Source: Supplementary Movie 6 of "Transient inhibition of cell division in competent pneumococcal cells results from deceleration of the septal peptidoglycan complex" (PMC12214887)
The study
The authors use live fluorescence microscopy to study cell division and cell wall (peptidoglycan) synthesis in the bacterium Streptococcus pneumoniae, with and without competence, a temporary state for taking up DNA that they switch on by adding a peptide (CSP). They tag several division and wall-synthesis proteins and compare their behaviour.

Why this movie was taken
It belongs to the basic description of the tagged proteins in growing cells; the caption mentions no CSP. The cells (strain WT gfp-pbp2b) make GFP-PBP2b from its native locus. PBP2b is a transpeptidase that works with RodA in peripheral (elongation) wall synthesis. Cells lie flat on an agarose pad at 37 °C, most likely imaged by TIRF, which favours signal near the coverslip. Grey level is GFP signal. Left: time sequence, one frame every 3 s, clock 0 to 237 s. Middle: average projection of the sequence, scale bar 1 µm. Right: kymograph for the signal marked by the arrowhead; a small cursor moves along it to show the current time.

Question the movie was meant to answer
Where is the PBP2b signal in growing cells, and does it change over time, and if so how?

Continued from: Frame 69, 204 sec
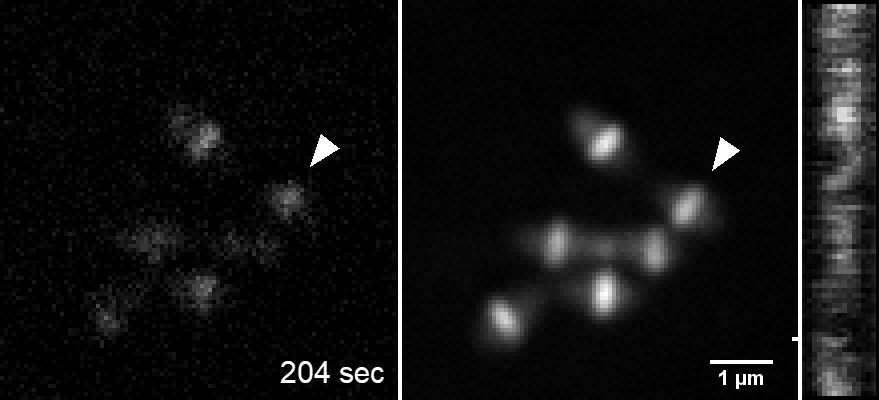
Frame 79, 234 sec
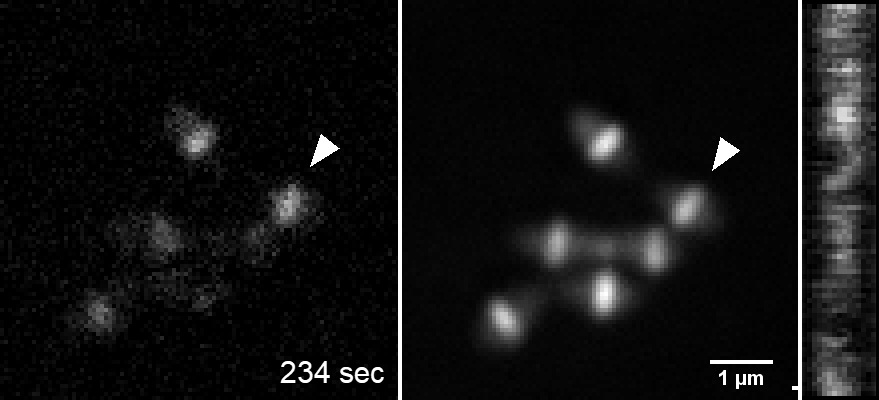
PBP2b nearly empties from the cell below the daughters, the zone that is brightest in the time average, while the arrowhead cell refills. In the cell below, the zone remains visible until 210 s. By 219 s only a weak focus and a flank patch remain; PBP2b returns at 225 s, nearly goes at 228 s, then scatters over one flank by 234 s. Even the zone that holds most PBP2b on average can thus lose most of its signal, though slight tilting in the TIRF field could add to the dimming.

At the arrowhead, the zone that recovered at 204 s is dim again by 210 s, spread at 219 s, and compact from 225 s, becoming one of the brightest in the field by 234 s, so bleaching has not exhausted the pool. Its signal lies mostly in the half of the band toward the arrowhead until about 228 s and is nearer the centre by 234 s, too short a shift to call a run. The right daughter forms a band at 216–222 s that later fades, while the left regathers PBP2b from 225 s.

Over nearly four minutes the growth zones stay within about 0.1 µm of their places while their PBP2b comes and goes. Most changes fit diffusion with transient capture, but the runs along the ring, clearest at the arrowhead at 93–111 s, point to a fraction of PBP2b moving with the wall-building complexes.

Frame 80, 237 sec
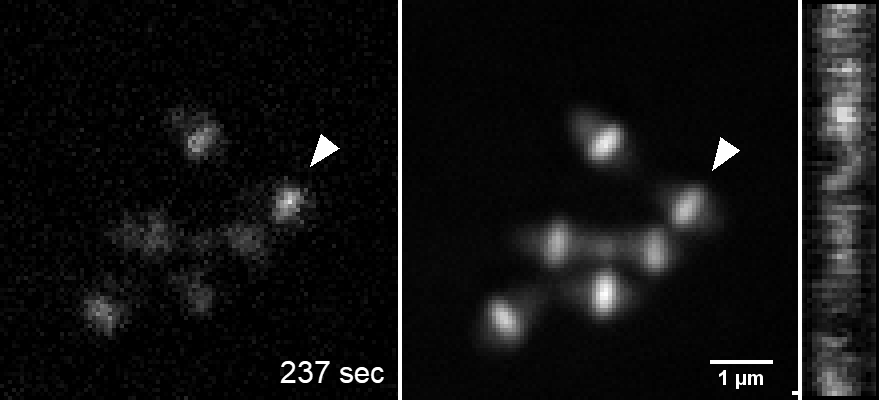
PBP2b starts to regather in the cell below the daughters while the left daughter releases it, so exchange continues to the last frame. In the cell below, the signal scattered over one flank at 234 s thins, and a small, dim zone re-forms in its original place. The left daughter's band loosens into a broad haze extending away from the old division site. The right daughter gains diffuse PBP2b, mostly on the side facing that site, with a faint trace between the two. At the arrowhead, PBP2b stays compact and bright, with no further movement that one interval could show.

Total signal cannot give the binding time of single molecules. The movie supports stable growth zones whose PBP2b is of at least two kinds: molecules probably diffusing and captured briefly, and a smaller, grouped fraction that at times travels along the ring for 12–20 s at roughly 15–20 nm/s. Single-molecule tracking, with wall synthesis blocked, would be needed to tie that movement to synthesis.

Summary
Pneumococcus builds its side wall from zones near midcell, where PBP2b crosslinks the glycan strands that RodA makes. In this movie, GFP-PBP2b marks about six such zones, which keep their positions to about 0.1 µm from 0 to 237 s, while the signal in each rises and falls within seconds. Two behaviours overlap. PBP2b often spreads over nearby membrane and gathers again in its zone, as in the left presumed daughter (thinly scattered at 117 s, compact at 132 s, scattered at 144 s), which fits diffusion and transient capture. PBP2b also travels along some bands. At the arrowhead, a compact focus ran from one end of the band to the other between 93 and 111 s, about 0.3 µm at 15–20 nm/s. The left daughter and the uppermost cell showed similar shifts. Total signal fell to roughly half, probably by bleaching, but the fluctuations of different cells were independent, so bleaching or a shared focus shift cannot explain them; tilting of single cells might contribute.

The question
The movie answers most of it. PBP2b is enriched in stable bands, probably at midcell, with weaker, changing signal on adjoining membrane (0, 27, 72, 147 and 237 s, and the time average). It changes over time in amount and spread (72, 117–132 and 195–204 s) and, at times, in position along the band: directed at the arrowhead at 93–111 s, in the left daughter at 90–102 s, and in the uppermost cell at 45–63 and 171–183 s. The arrowhead run is the surest; the others are shorter or less clean. The speed is close to that of synthesis-driven PBP2x (about 22 nm/s, PMC6386697), and companion movies of RodA and PBP2x also show slanting kymograph lines. That synthesis drives PBP2b here is inferred, since nothing in the movie blocks it, and pooled signal at 3 s intervals cannot show how many molecules move or for how long.

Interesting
The arrowhead run became visible just after the zone had dimmed. Perhaps moving complexes are often present but hidden under unengaged PBP2b. I am fairly sure of the run, less sure of this reason. Sparse single-molecule tracking, with and without blocked wall synthesis, would test it.

PBP2b recurs between the two daughters (6, 18–27 and 51 s; nearly gone by 60 s). The old division site may keep some binding capacity, or two membranes may overlap there. I am moderately sure of the recurrence, but not of the cause. Membrane and FtsZ labels, plus photobleaching one daughter, would test whether the membranes are still continuous.

The uppermost cell repeatedly fills a lobe on one side of its zone (6, 78 and 168 s), and the time average keeps it. The two cell halves may differ in PBP2b access, or the cell may be tilted. The asymmetry is fairly certain, its meaning is not. Three-dimensional imaging with a membrane dye would separate these.

